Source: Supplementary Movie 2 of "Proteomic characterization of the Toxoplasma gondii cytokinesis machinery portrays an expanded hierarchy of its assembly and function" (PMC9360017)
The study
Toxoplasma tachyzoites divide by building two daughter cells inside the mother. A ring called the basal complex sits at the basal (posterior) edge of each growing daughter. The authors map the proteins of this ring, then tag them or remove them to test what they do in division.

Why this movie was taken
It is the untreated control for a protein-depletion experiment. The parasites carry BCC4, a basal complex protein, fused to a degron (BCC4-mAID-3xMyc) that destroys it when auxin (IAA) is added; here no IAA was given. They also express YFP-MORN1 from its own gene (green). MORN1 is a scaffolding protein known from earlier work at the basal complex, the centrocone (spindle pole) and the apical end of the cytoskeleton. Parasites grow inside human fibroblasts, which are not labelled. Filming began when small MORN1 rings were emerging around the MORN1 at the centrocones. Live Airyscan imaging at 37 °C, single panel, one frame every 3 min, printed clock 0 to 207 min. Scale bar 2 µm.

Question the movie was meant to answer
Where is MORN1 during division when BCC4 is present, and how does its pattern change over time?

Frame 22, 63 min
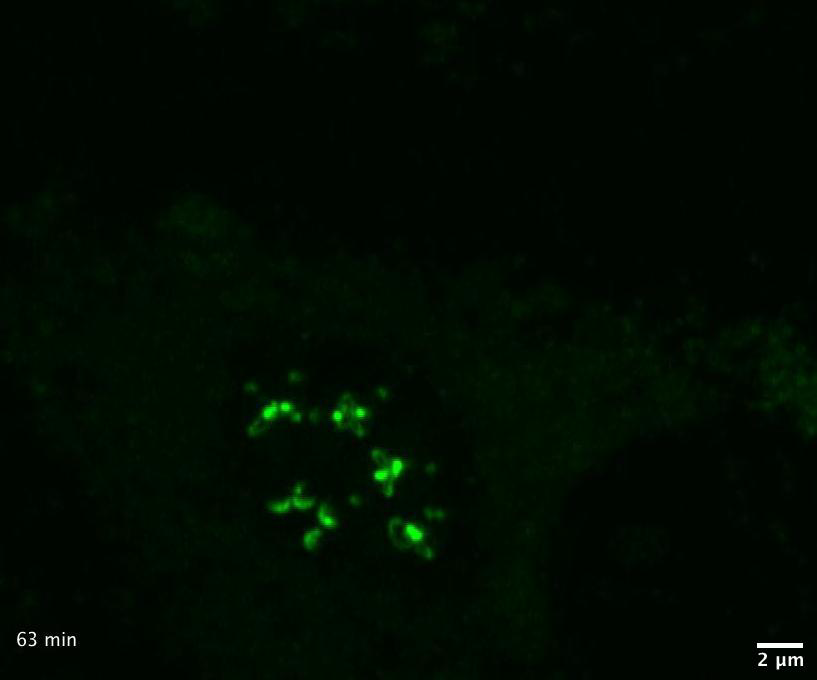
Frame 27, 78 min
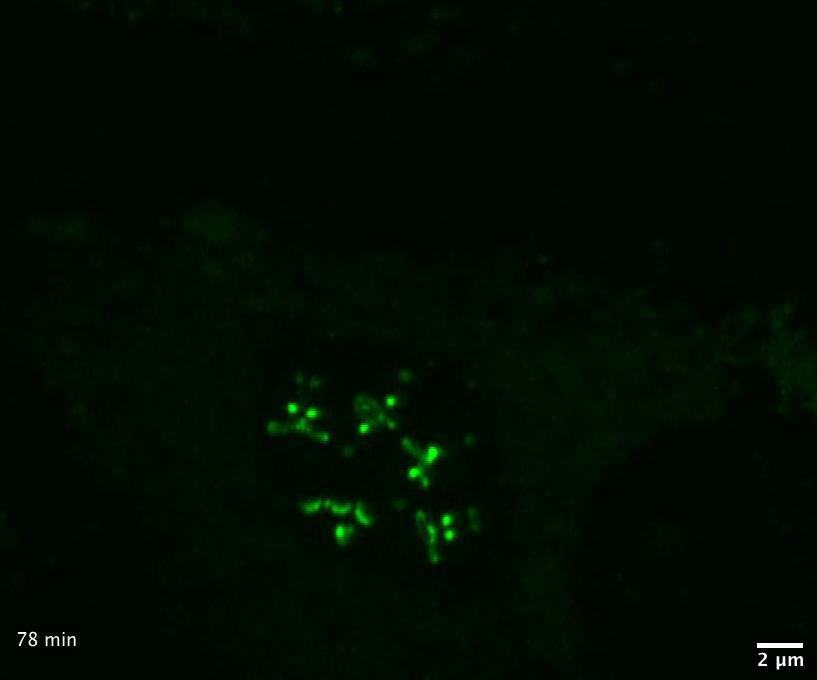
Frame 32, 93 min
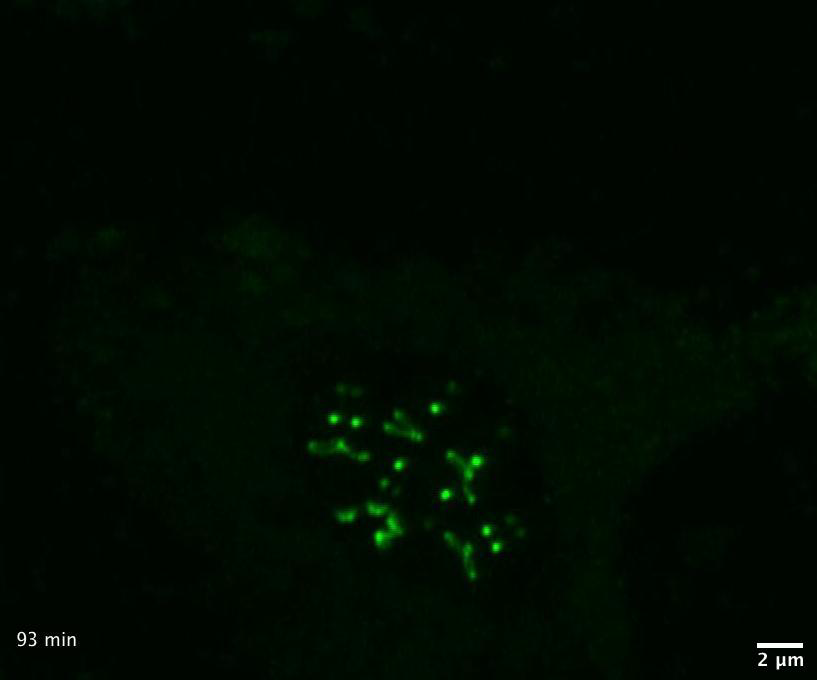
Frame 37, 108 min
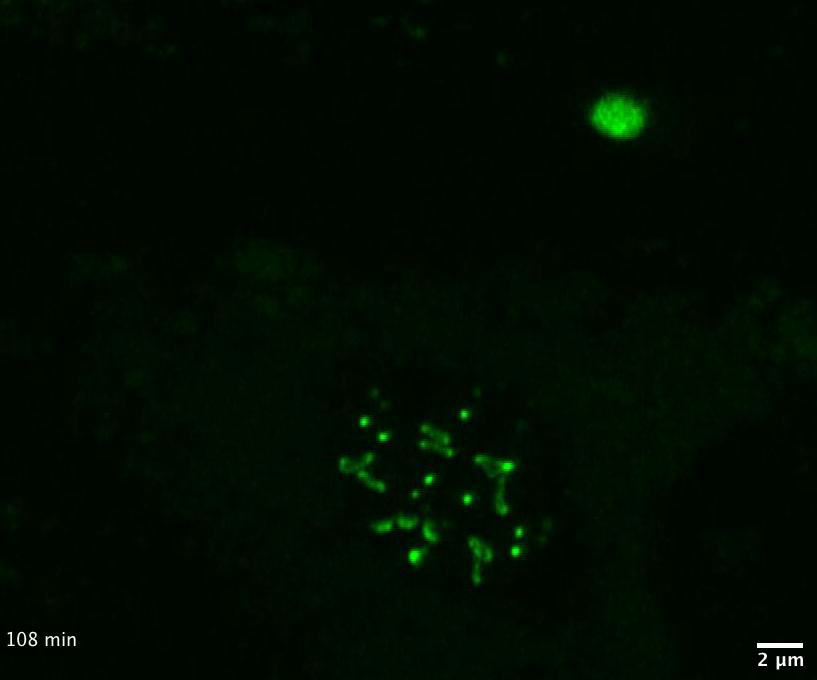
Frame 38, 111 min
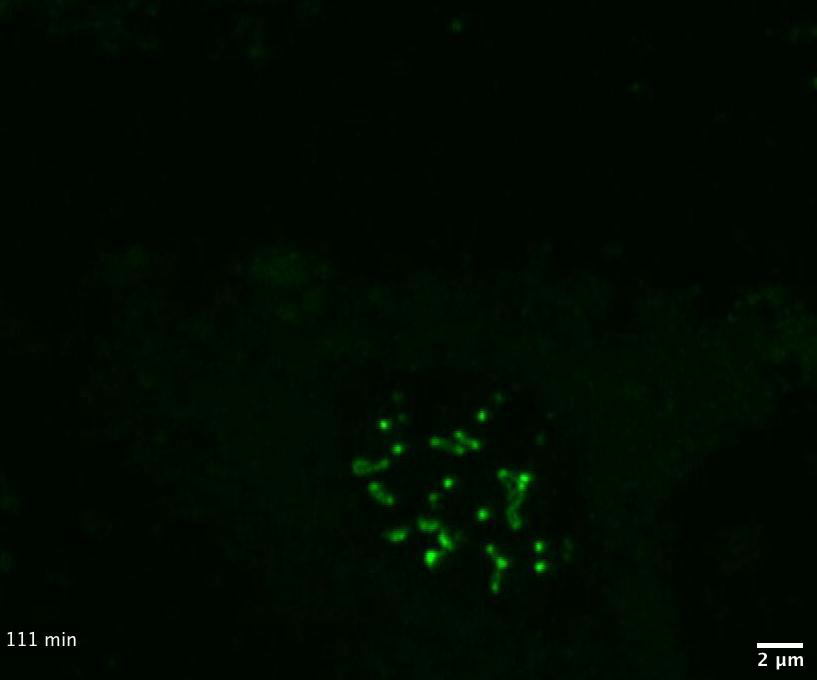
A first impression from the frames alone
Half of the mothers carry one daughter that points backward, toward the mother's own basal end. Seen: in the upper-middle mother, and less cleanly in the upper-right, MORN1 reads apical spot, centrocone, paired rings, centrocone, apical spot along one line, and the inner half points at the cluster of mothers' basal complexes. At about 87-93 min two faint spots lie between the inner centrocones and this cluster, as expected for the inner buds' apical ends. The other two mothers keep both buds side by side, pointing away from the cluster. Known: endodyogeny usually gives two daughters facing the mother's apical end. Inference: one bud per middle mother has reversed polarity, and crowding by neighbours on both sides may favour this. The background does not mention it, and four mothers cannot establish a position effect.

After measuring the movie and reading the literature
Some Toxoplasma mothers build one daughter facing backward
In two of the four dividing Toxoplasma parasites in the control movie, one of the two daughters growing inside the mother points back toward the mother's rear, and a 3D image in the same paper shows one more mother with oppositely facing daughters.

Not testable here: there is no z information or tubulin marker in the live movie, no untagged parental line, and only four mothers, so neither frequency nor cause can be judged.

Toxoplasma normally builds two daughters side by side, both with apical ends toward the mother's front. MORN1 marks each bud at a faint apical spot, a bright centrocone and the basal ring. Their order gives a bud's direction.

Seen. In the registered control movie I counted eight faint apical spots and eight centrocones in four mothers at 69 min. In 2 of 4 mothers both spots lie outward, and sister buds are within about 20 degrees of each other from 66 min. In the other 2 of 4, upper-middle and upper-right, one bud points outward and one inward. The upper-right inner bud is reversed (141-166 degrees) in every scored frame from 54 to 111 min. The upper-middle inner bud goes from sideways (84 degrees, 60 min) to reversed (179, 81 min), with both rings between separating centrocones. Inner apical spots are as bright as outer ones. The first reader's geometry is right, but the spots cited at 87-93 min are poor evidence, because a brighter spot present from frame 1 wanders there.

Against a simple story: the upper-middle sisters were already splayed by 119-137 degrees at 48-60 min, so much of the turn is the pair rotating together; after 93 min their angle reads 138-153, perhaps because the wandering spot is mistaken for the apex.

Repeat. Of the other movies only Movie 4 can be scored: its one mother, in 3D, has two tubulin-outlined daughters lying antiparallel. This weakens the projection rival without removing it for the live vacuole. Movies 1, 3 and 5 cannot be scored.

Source paper. Fig. 7d, the same vacuole, has arrowheads naming the inner spots as daughter apical ends, and Fig. 7e prints the antiparallel pair. I found no remark on orientation in the text, Methods, supplement or review file passages. The reversal is thus printed and labelled but not described.

Literature. The nearest opened paper, a 2020 review (PMC7289922), says buds form next to each other rather than in opposing orientations. My searches, limited to titles and abstracts of open papers, found no description of reversed daughters in unperturbed tachyzoites; older microscopy may contain one.

Conclusion. One reversed bud in 2 of 4 live mothers, plus one 3D mother, is very likely real in this uninduced line. Crowding as the cause is unsupported. Turning after the apex forms rests on one bud in 2D. The fate of reversed daughters is unknown, since tracks become ambiguous after about 126 min. Scoring 3D stacks of the parental line with tubulin and an apical marker would settle it.

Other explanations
1. Projection of a tilted but forward bud (about 6%). For: no z data in Movie 2. Against: tilt cannot by itself place the apex 140-179 degrees from the projected axis unless the bud is past sideways; the Movie 4 rotation shows a true antiparallel pair, though in another cell.
2. Inner spots are maternal or residual-body MORN1 (about 3%). For: a wandering bright spot is present from frame 1 and probably is one of the two spots at 87-93 min. Against: the two spots used at 69 min are dimmer, match outer apices, and complete the expected eight.
3. The inner centrocones belong to other parasites (about 1%). Against: each separates from its sister in continuous tracks to about f41.
4. Tag effect (mAID or YFP) on how often this occurs: cannot be excluded; every scored mother is this line. Fig. 7c shows near-zero double-headed parasites without IAA, so there is no gross division defect.
5. Imaging stress: cannot be excluded for Movie 2; Movie 4 is fixed material without long live imaging, so it is not needed there.

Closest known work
PMC9360017 (source; passages and Fig. 7 opened): pictures and labels the inner apical ends and an antiparallel pair, without describing reversal.
PMC7289922 (passages opened) is the nearest other paper: it says daughter buds form next to each other rather than in opposing orientations, because centrosomes lie close together, in a passage on Babesia that generalises to Apicomplexa. Same subject, opposite generalisation. What is left as new is the explicit statement and time course of an opposed pair in uninduced tachyzoites.
PMC9181098 (passages opened): BCC7 loss does not alter polar orientation of daughter assembly or rosettes; no reversed bud in passages read.
PMC12421850, PMC4134349, PMC3519896, PMC10190553, PMC12039231 (keyword passages only): nothing on reversed daughters found.
PMC2924399 (abstract only): Janus-headed parasites after MORN1 loss, which lack a basal complex; not two ringed buds facing opposite ways in a control.
From memory, untested: older electron microscopy or live IMC imaging may mention occasional oppositely oriented daughters.

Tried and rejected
Position effect: 4 mothers, 1 in 6 by chance, not supported. Independent swing of the upper-middle inner bud: weakened, since its sister-sister angle was already 119-137 at f17-21. Movie 3 and Movie 5 as comparisons, and Movie 1: not scorable. Fate of the reversed daughters: the automatic tracks jumped onto basal complexes after about f42, and by eye eight centrocone-like spots remain at f44 but identity is ambiguous at f45-51; maturation and a role in closing the rosette are therefore dropped as claims. Spots at 87-93 min as main proof: rejected because of the wandering spot.

